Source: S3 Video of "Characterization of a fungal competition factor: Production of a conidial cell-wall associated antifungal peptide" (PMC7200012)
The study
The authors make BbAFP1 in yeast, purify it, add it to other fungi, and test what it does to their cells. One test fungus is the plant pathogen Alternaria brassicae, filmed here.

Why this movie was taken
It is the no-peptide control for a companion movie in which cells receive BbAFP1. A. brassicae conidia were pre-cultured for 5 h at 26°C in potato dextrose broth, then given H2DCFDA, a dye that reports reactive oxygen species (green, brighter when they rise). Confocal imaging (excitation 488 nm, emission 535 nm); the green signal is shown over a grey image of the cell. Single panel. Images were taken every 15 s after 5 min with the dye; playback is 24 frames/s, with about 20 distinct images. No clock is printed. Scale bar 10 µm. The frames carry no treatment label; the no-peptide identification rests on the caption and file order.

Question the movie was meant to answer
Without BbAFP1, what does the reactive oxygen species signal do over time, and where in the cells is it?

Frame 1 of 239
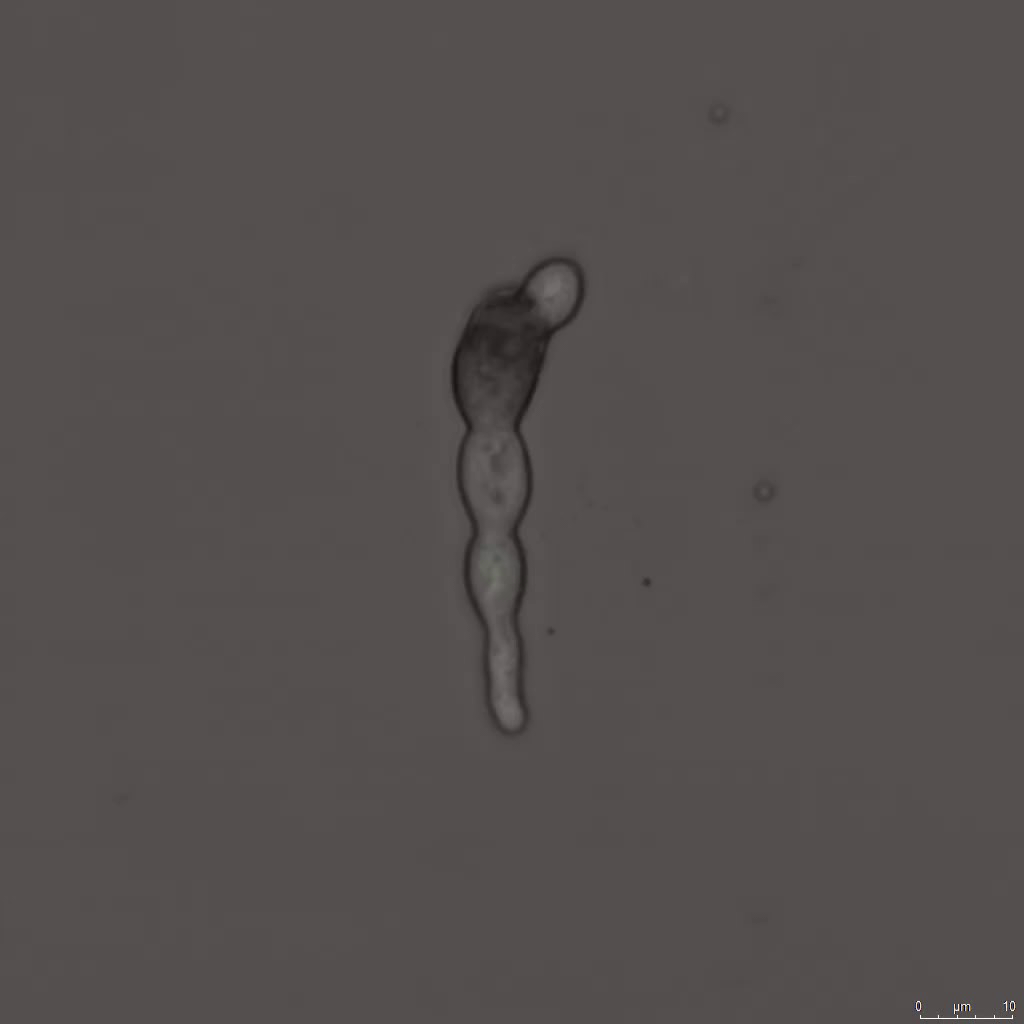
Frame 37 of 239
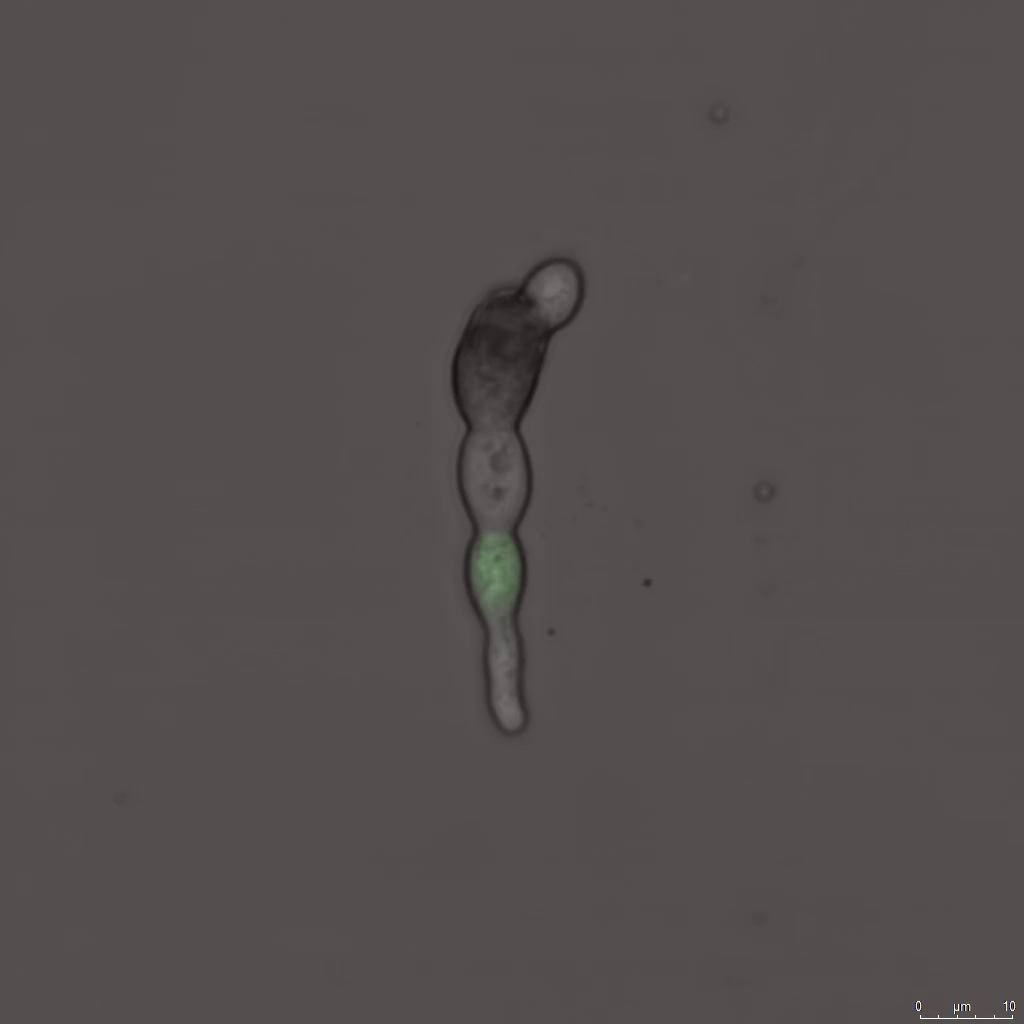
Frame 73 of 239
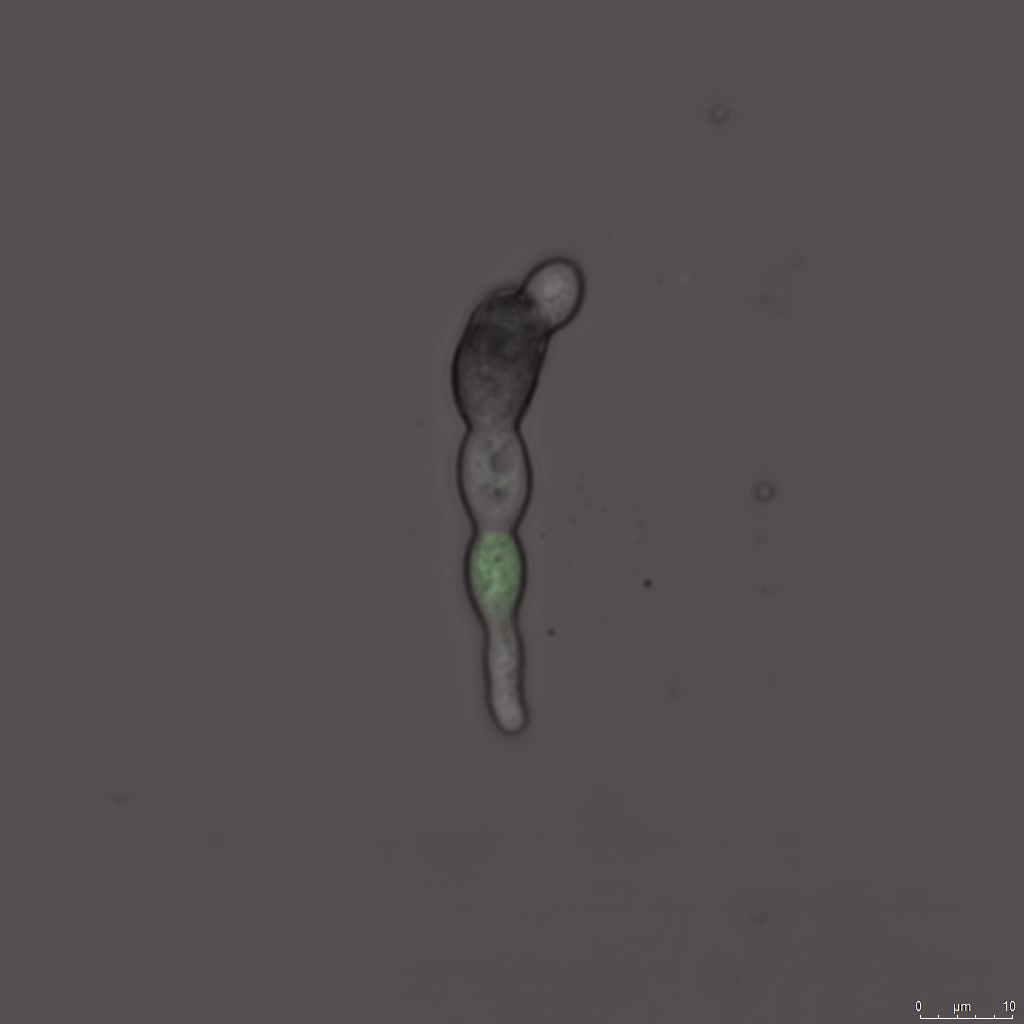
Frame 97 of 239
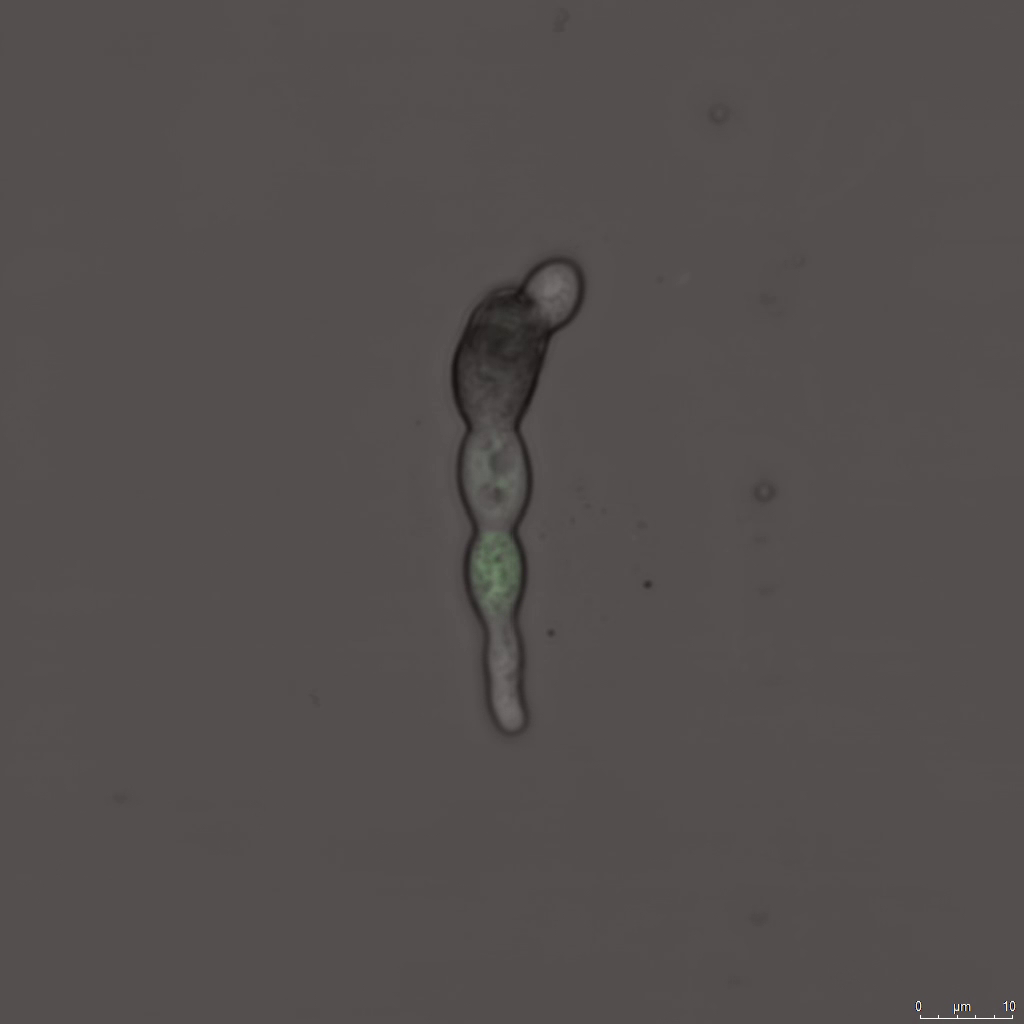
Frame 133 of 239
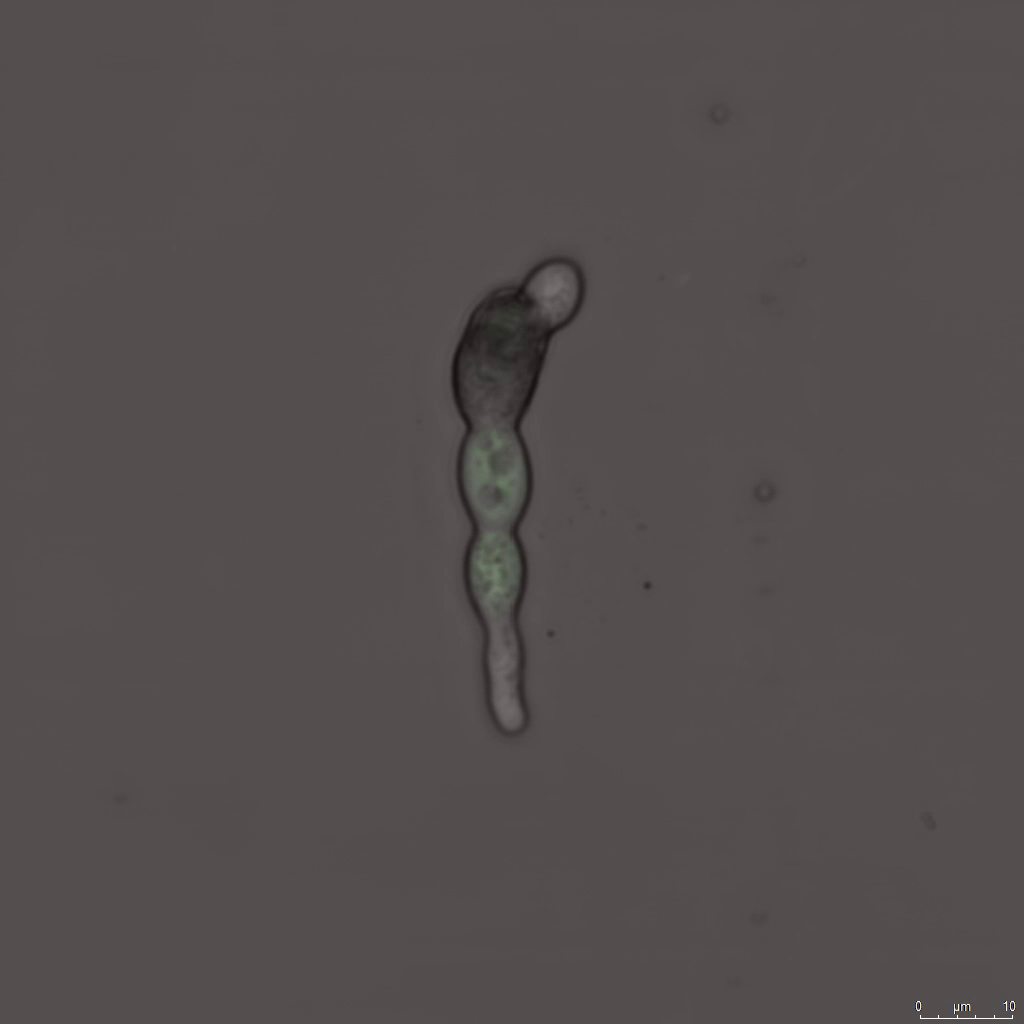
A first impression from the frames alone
Oxidation appears cell by cell, from the extension side toward the pigmented body. The frames show the cell beside the extension responding first, the middle pale cell about 150 s later at half-maximum, and a weak trace in the pigmented cell that grows slowly from about 75 s. Neighbours differ sharply across the constriction. The middle cell keeps gaining after it becomes the brighter one, which argues against simple diffusion of oxidised dye from the first cell. The order could reflect cell age, wall permeability to dye or antioxidant reserve (younger, thinner-walled cells first), or a signal passed between cells. The pigmented cell is hard to place because melanin may hide signal. One spore cannot establish a directional order.

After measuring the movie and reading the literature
Spore cells light up at different times
In one untreated germinating spore, two neighbouring pale cells turned on an oxidation-sensitive dye about 150 seconds apart, but whether the change moves from the extension toward the dark body is not established, and one of three arms in a second, treated spore clearly runs the other way.

The decisive tests cannot be run here: there is one untreated spore, and no control for dye loading, laser dose or septal state. What follows is a timing result in one pair of cells, with mechanism inferred.

An Alternaria conidium is multicellular, and in this germling the cells do not report oxidation together. The pale cell beside the extension reaches half of its maximum at 30 s and fades after 60 s; the next pale cell reaches half at 180 s and is still rising at 285 s. The change is a step at the constriction, with no front crossing the middle cell. Drift, clipping and repeated frames do not explain it.

The order beyond that pair is unresolved. The pigmented body's upper part comes before the middle cell at low thresholds and by half of its own maximum, but after it at higher thresholds. It is faint, blocky and under melanin. Its lower part is later still, as the first reader's order would have it. The extension and the far bulb stay dark.

The argument against diffusion holds in part. After 180 s the middle cell gains 39 units while its neighbour loses 14. Before 150 s the neighbour's loss covers the gain, so early passage of dye is possible.

The peptide-treated spore, the only other movie with this dye, cuts both ways. After drift correction, two of three arms run from germ tube to body. In the third, the body cell passes threshold at 90 s and the tube tip at 180 s, and this reversal is plain by eye. A fixed tip-to-body direction therefore fails in 1 of 3 arms, while a tendency for tubes to be early is supported in 2 of 3. Cells with their own timing, tubes often first, is my preferred reading at about 60%. A relay of variable direction remains possible.

The paper reports only a weak control signal. Its Fig 3C displays staggered lighting in the treated spore without remark in the passages read. The nearest opened work shows that septal plugging keeps neighbouring Aspergillus compartments different; unsynchronised responses among germlings are known for calcium, and light alone can oxidise the probe. What is left as new is small: a measured 150 s stagger between two cells of one untreated spore. It matters mainly as a caution that a control value depends on which cell and minute is read. Many untreated spores with a ratiometric peroxide sensor would settle the order.

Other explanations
1. Dye uptake or wall permeability alone sets the order (a narrower form of the best explanation; about 35% as main driver, contained in the 60%). For: tubes precede body in 2 of 3 S2 arms. Against: the thin-walled extension and bulb of S3 stay dark; S2 right tube tip follows a body cell.
2. Signal passed between cells, about 12%. For: 150 s lag, inverse curves (r = -0.97, a check, weak because both are monotonic), 2 of 3 S2 arms, and in the reversed S2 arm green lies continuously between base and tip by frame 193. Against: no gradient in S3; direction not fixed.
3. Passive passage of oxidised dye as main cause, about 15%. For: between 60 and 150 s the first cell loses 36.7 units and the middle gains 27.6, so early transfer fits in quantity. Against: late rise exceeds the neighbour's loss and is uphill in displayed intensity.
4. Display artefact, focus or drift: about 3% for the pale pair; about 50% for any claim about the pigmented part, whose rank depends on threshold.
5. Laser photo-oxidation as main oxidant: compatible with 1-3, untested; cannot alone explain why cells differ.

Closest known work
Nearest opened: PMC5519613 (passages), Aspergillus niger: septal plugging by Woronin bodies maintains different cytoplasm in neighbouring compartments. Same: sharp differences between adjacent cells. Differs: no ROS dye, no germinating multicellular conidium. Left as new: only the measured 150 s stagger of H2DCFDA signal in one untreated Alternaria pair.
PMC7200012 (opened): Fig 3C shows staggered onset in a treated spore without describing it.
PMC7617832 (passages): marked heterogeneity in timing of calcium responses among A. fumigatus spores and germlings; between germlings, different signal.
PMC4183549 (passages): light alone raises DCFH2-DA fluorescence in a cell-free system; no fungus.
PMC10023807 and PMC5656841 (abstracts from search only): septal pore plugging under stress and its ATP dependence.
No matching report in searches of checks, which cover titles and abstracts only.

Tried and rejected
Drift, clipping and repeated frames do not explain the S3 lag. No front inside the middle cell. Total green is not conserved: 74 at 60 s, 65 at 150 s, 99 at 285 s. My first claim that the pigmented upper part clearly precedes the middle cell was withdrawn: it reverses at thresholds 2 and 3. S2 timings redone with drift correction: right arm reversal held, but 2 of 3 arms support the first reader's direction. Vacuole enlargement: dark-pixel counts noisy and confounded by green, not used. S2 saturates, so half-maximum times there are less reliable than thresholds.

